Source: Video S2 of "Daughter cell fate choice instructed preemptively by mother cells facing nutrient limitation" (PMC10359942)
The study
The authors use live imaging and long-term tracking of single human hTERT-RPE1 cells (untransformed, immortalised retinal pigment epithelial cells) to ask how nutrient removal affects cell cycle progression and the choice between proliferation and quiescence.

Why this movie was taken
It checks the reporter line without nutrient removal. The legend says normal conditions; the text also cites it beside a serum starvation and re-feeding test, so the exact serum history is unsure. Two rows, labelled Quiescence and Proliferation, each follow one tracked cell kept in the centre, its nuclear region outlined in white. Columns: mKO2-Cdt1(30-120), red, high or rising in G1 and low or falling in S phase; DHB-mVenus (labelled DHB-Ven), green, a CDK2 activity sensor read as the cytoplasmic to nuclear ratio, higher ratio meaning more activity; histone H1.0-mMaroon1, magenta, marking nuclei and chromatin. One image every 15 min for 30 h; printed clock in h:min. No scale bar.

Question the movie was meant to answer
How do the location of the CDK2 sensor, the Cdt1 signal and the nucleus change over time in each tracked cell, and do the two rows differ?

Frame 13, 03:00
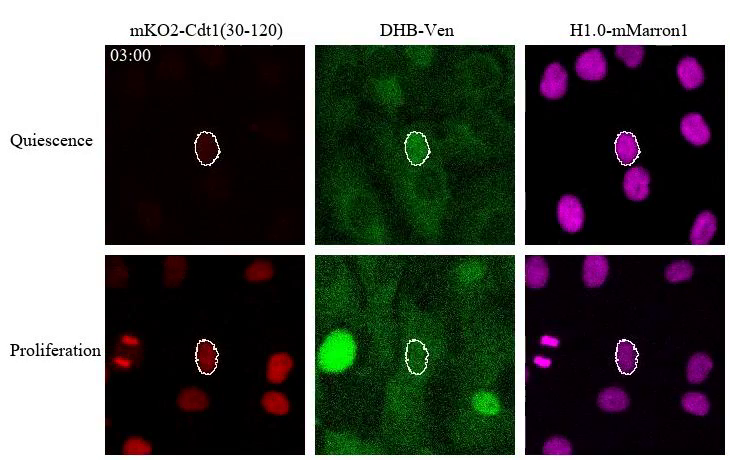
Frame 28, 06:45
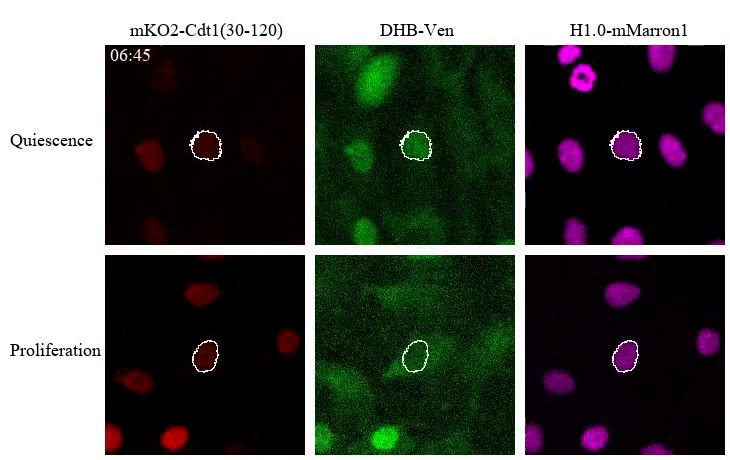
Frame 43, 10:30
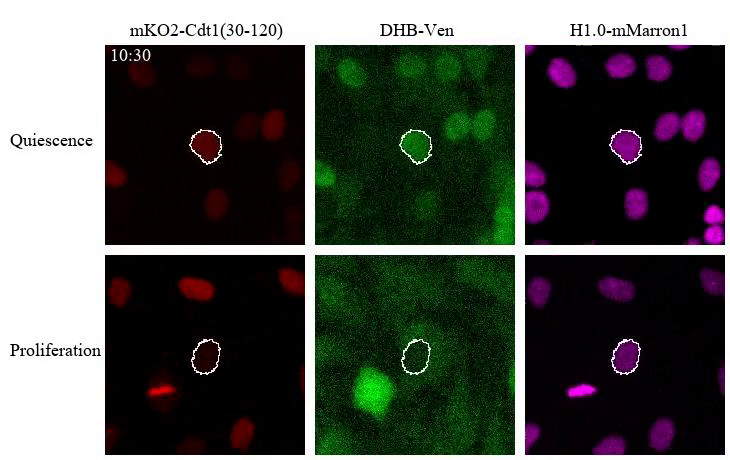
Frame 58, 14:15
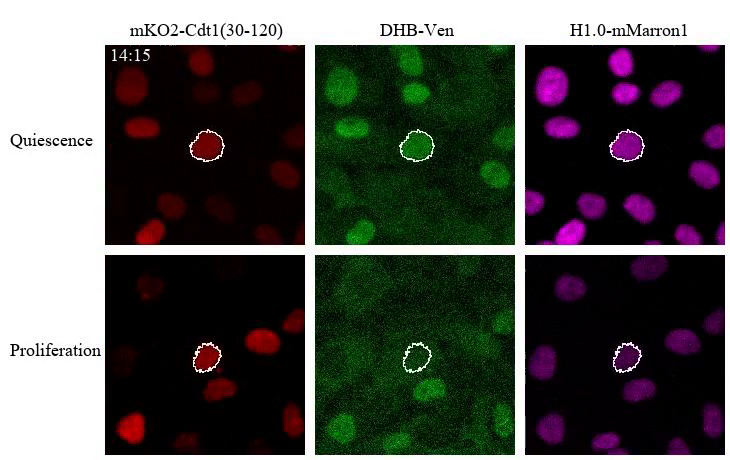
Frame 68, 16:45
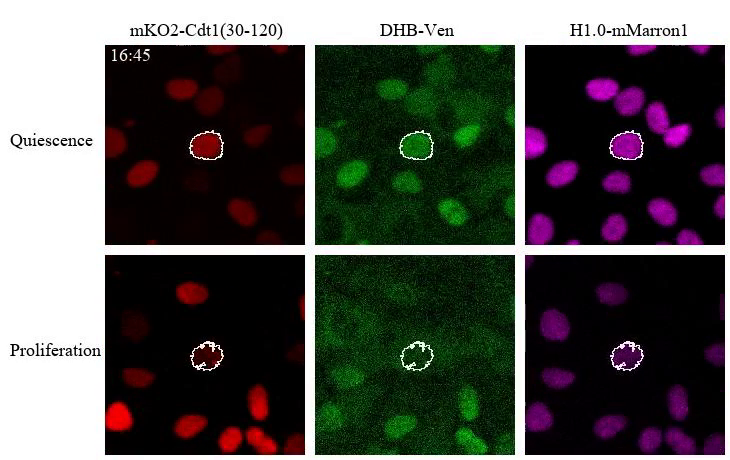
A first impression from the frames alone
The Proliferation trace joins three different cells. Seen: at 05:30 Cdt1 doubles in one 15 min step, while the dimmer original nucleus lies beside the outline. At 11:45 the whole neighbourhood shifts, and the outline moves from a smooth, DHB-dark, Cdt1-poor nucleus to a dim, ragged, DHB-nuclear, Cdt1-positive one. The cell left behind divides at about 13:00 outside the outline. Inference: a trace plotted from this row would show false Cdt1 peaks and a false S-to-G1 return without mitosis. This matters for a movie meant to validate the reporters and long-term tracking.

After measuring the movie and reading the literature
The tracked-cell outline jumps between different cells
In a movie meant to follow one dividing and one resting cell for 30 hours, the outline of the dividing cell hops twice onto neighbouring cells and the resting-cell outline hops once, so the sudden marker changes at those moments are tracking errors and not biology.

What could not be done comes first. The decisive test, re-tracking the raw full field, cannot be run from this movie. At one of the three steps (05:30) nuclear area goes against my reading, and an automatic test on reporter levels found only two of the three jumps.

The movie should show two retinal pigment epithelial cells, one cycling and one resting, each followed for 30 h. In 3 of 240 frame-to-frame steps the outline moves to another nucleus: twice in the cycling row, as the first reader said, and once in the resting row, which was missed.

At 11:45 a large, Cdt1-poor nucleus that excludes DHB is replaced by a small, dim, Cdt1-positive, DHB-nuclear one. The old nucleus is still in view, off-centre; the new one was already a neighbour 15 min before. The old cell forms a condensed plate at 13:00 and divides outside the outline. The apparent return to G1 without mitosis is false.

At 05:30 a nucleus losing Cdt1, as on entering S phase, touches a brighter one. Inside the outline Cdt1 goes from 85 to 175 while the other nucleus drops from 167 to 62. Exchanging the identities makes both traces much smoother and puts the two nuclei on one steady crossing path. The area objection and a neutral H1.0 keep this at about 90%.

At 06:00 the Quiescence outline leaves an oval nucleus, which stays on the left with its own signals, for a rounder neighbour with weaker H1.0. Their Cdt1 and DHB are similar, which is why the automatic test did not flag it.

As controls, a close pass in the Quiescence row at 03:15-03:30 causes no exchange, and 0 of 5 examples in Video S1 show a jump by a coarser test.

Seen: the outline changes nucleus. Untested: why. The Methods describe semi-automatic TrackMate tracking, so a linking error is likely, but that is inference. The claim covers this movie only.

Both labels still hold for the cells outlined last: the third Proliferation cell gains and loses Cdt1 and divides at about 25:15, and the second Quiescence cell keeps DHB nuclear to the end. Fig 2C, 40 h long with other division times, is not this row; errors in other plotted traces cannot be judged. Such errors are familiar in cell tracking. This is a quality note, not a biological finding.

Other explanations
1. 05:30 only, two nuclei touch and part without exchange: 9%. For: area (0.85 against 1.02 and 0.95 at the other jumps), H1.0 neutral. Against: Cdt1 would have to double in one nucleus while falling from 167 to 62 in the other; path and orientation.
2. Quiescence 06:00, same nucleus rounding up: 6%. For: automatic test not flagged. Against: an oval nucleus with the old signals stands at y+29,x-54, and two other neighbours shift similarly.
3. Stage or crop movement with one continuous cell: 2%. The old nucleus should stay central; it does not at 11:45 or 06:00.
4. Real biology at 11:45 (return to G1 without mitosis): 1%. The left-behind cell enters mitosis at 13:00.
5. Focus, bleaching or display scaling: 1%. Other nuclei largely keep their values across the steps.
6. Splicing of different fields: 1%. Old and new nuclei share the field on both sides.

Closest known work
Nearest opened: PMC9356409 (Cell-ACDC, passages read). It says automated tracking still needs manual correction and that a one-frame error propagates. Same: the kind of error. Differs: a tool paper, not this movie. PMC7670479 (StarDist and TrackMate, opened by keyword, no match) and PMC5464964 (PCNA cell-cycle tracking, opened by keyword, no match): related method only. PMC7580893 (OrganoidTracker, opening only): manual correction of nuclear tracks. Left as new: only the location of three jumps in this one movie, with no biological content.

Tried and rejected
Whole-panel correlation was too ambiguous, because cells move far in 15 min; replaced by nucleus-by-nucleus matching. Rejected as jumps: Proliferation 03:30-03:45 and 06:15-06:30 (fast movement, nuclear signals continuous); Quiescence 03:15-03:30 (a Cdt1-poor nucleus passes, outlined Cdt1 stays 49->52), which shows a pass can be told from an exchange when levels differ. The automatic test over 240 steps also gave high stay costs at 12:00-12:30 and 24:15-26:00. At 12:00-12:30 the outline is ragged and the test preferred no exchange; around 25:15 the cell is in mitosis. Video S1 Example 5 frame 48 is a real division.

